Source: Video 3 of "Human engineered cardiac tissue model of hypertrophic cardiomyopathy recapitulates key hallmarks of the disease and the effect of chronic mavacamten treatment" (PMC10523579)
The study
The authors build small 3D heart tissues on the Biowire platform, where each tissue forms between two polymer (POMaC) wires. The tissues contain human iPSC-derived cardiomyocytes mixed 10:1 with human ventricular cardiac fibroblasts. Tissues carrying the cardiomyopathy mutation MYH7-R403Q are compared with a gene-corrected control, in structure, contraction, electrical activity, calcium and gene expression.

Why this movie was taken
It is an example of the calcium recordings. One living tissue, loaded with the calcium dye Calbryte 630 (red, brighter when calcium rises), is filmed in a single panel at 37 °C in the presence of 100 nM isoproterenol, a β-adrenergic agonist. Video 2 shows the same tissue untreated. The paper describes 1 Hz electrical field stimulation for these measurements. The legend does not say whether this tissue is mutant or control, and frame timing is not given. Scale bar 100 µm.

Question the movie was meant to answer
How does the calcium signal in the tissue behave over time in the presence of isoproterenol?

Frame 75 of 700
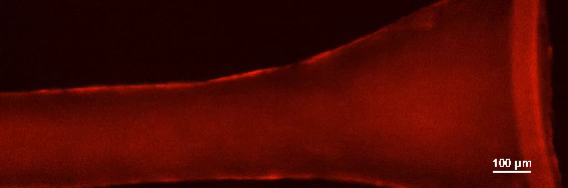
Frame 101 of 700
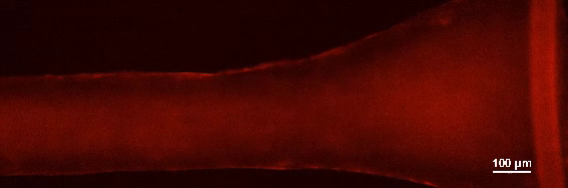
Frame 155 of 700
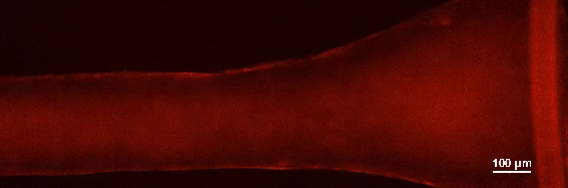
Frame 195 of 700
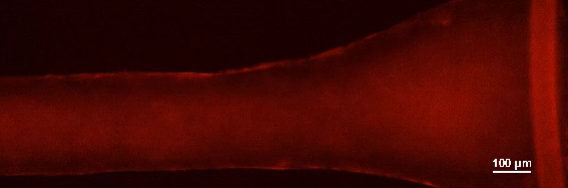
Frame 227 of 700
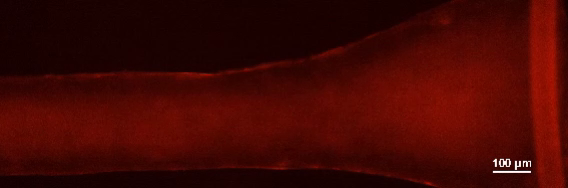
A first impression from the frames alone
Isoproterenol shortens the calcium transient, but the lag from calcium fall to wire recoil barely changes. Frames and notes: with the drug, calcium stays above half-height for about 15 frames, against 23-24 untreated. The wire still loses half its pull about five to six frames after calcium has half fallen in both recordings. Established knowledge: in adult heart, PKA also phosphorylates cardiac troponin I and myosin-binding protein C, which speeds myofilament relaxation. Stem-cell-derived cardiomyocytes often keep much slow skeletal troponin I, which lacks the cardiac N-terminal PKA sites. Inference: the β-adrenergic response may act mostly on calcium cycling (phospholamban) with little myofilament lusitropy, as expected of an immature sarcomere. A slow dye, or a lag set by wire and tissue mechanics, could instead hide a real change.

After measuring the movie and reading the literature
Unchanged calcium-to-recoil lag holds only near half-height
In one lab-grown heart tissue, isoproterenol shortens both the calcium signal and the twitch, but the seemingly unchanged delay between them appears only near half-height and in some regions: measured near the peak it usually shortens and measured late it lengthens, so it cannot tell us how the muscle filaments respond.

What cannot be tested comes first. There is one tissue of unstated genotype, one recording per condition, an uncalibrated dye and no troponin I data. The proposed mechanism, weak filament relaxation in immature sarcomeres, is untested. What can be tested is whether the calcium-to-recoil delay really stays constant.

The underlying drug response is real. With isoproterenol calcium width at half height falls from 25.0 to 16.4 file frames and twitch width from 21.4 to 17.6, while wire travel grows from 15.7 to 25.6 px. A frame is about 10 ms if pacing is 1 Hz. One region disagrees: at the left end the calcium width barely changes (15.5 to 15.2). The source paper already shows the response in many tissues of both genotypes (Figure 3C-F), and another Biowire study reports it (PMC10988518).

The constant delay is weaker. At half height it matches within half a frame in 3 of 7 overlapping regions of interest and differs in 4. Near the peak (90% level) it is shorter with drug in 6 of 7, and late (25% level) it is longer in 7 of 7, in all 36 beat pairs each time. In the fixed region the change is 13.6 to 8.3 frames early and -1.0 to 2.6 late. The right region is the exception: its delay lengthens at every level. So half height is often near where the change switches sign, but not everywhere. Movement of up to 18 px adds doubt; removing a modest assumed motion term changes the half-height comparison.

Do the filaments respond? The evidence is mixed. At the same falling wire position, recoil is 99-106 px/s in 6 of 6 untreated beats and 228-237 px/s in 6 of 6 drug beats, at a slightly lower calcium signal with drug. Passive mechanics alone would not give two speeds at one position, but larger and faster shortening could. A simple activation model favours a faster off-rate but is degenerate. Against filament desensitisation, the falling loop limbs do not shift to higher calcium, and late delays lengthen. Retained slow skeletal troponin I is plausible in such cells (PMC4223713), but in mice it blunts rather than abolishes drug-speeded relaxation (PMC9870330).

Verdict: an ordinary isoproterenol response, already in the paper, with an apparent constancy that depends on level and region (about 75%). Little filament response is not supported and not excluded. What is left as new is a caution about half-height lags in one tissue.

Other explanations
1. Calcium cycling responds, filaments hardly do (first reader). FOR: falling limbs of the calcium-wire loop show no rightward shift with drug (0.108 against 0.118 ΔF/F0 at 8 px); hiPSC myocytes can retain fetal troponin I (PMC4223713). AGAINST: recoil about 2.3 times faster at the same wire position in 6 of 6 beats, at slightly lower signal; an activation model with shared filament terms fits worse (rms 1.67 px) than with a freed off-rate (1.25; 9.5 to 18.4 per s), same direction in 9 of 9 ROI/motion settings. That model is degenerate, so weak. About 12%.

2. Filament relaxation speeds up (PKA on troponin I or MyBP-C). FOR: faster recoil, model direction. AGAINST: no rightward loop shift; larger, faster shortening and faster calcium fall can also speed recoil; late lags lengthen, not shorten (7 of 7 ROIs). About 35%, not exclusive of the best explanation; not tested.

3. Passive wire or tissue mechanics set the lag. AGAINST: recoil speed differs 2.3-fold at the same position. FOR: viscoelastic and history effects cannot be excluded. About 10% as main cause.

4. Slow or saturating dye hides a change. Uncalibrated and untestable here. Contributing, about 25%.

5. Motion or focus contaminates fluorescence. FOR: large displacements, opposite results in left and right ROIs. AGAINST as the whole cause: tracked and cross-section-sum signals keep the level dependence. Contributing, about 60%.

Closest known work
Nearest: PMC10988518 (opened at passages). Biowire tissues, Fura-4F calcium at 100 fps and wire force; isoproterenol and dobutamine increase amplitude and speed both kinetics. Same: platform, drug, faster calcium and relaxation. Differs: no calcium-to-recoil lag in passages read.
PMC10523579 (source, opened): same response in both genotypes; no lag.
PMC4223713 (opened at passages): hiPSC myocytes keep fetal troponin I for 9+ months; not Biowire.
PMC9870330 (opened at passages): review; slow skeletal troponin I blunts but does not abolish isoprenaline-speeded relaxation (1.3-fold against 1.7-fold, mouse).
PMC4240166 (opened at passages): in ssTnI mouse myocytes isoproterenol still speeds calcium fall.
PMC8877418 (opened at passages): engineered tissues, isoproterenol raises relaxation velocity.
PMC9584061 (opened at passages): troponin T mutant iPSC myocytes; not a drug-lag study.
PMC5159616 (not opened).
Left as new: only a caution that a half-height lag is level- and region-dependent in this one tissue.

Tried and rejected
Wire tracking by strongest gradient and profile correlation jumped between edges; replaced by the leftmost significant edge, median of eight row bands. Dense optical flow gave no output; block matching used, with per-block correlation down to about 0.55 at drug peak. First version of half-fall timing scattered by up to 2.1 frames. After re-baselining, first and last crossings gave almost the same results, so the choice does not drive the result. Converting wire position with power 1.5 shifts all lags but keeps the sign pattern in fixed and cross-section-sum ROIs. Activation model degenerate (on-rate to zero), weak evidence only.

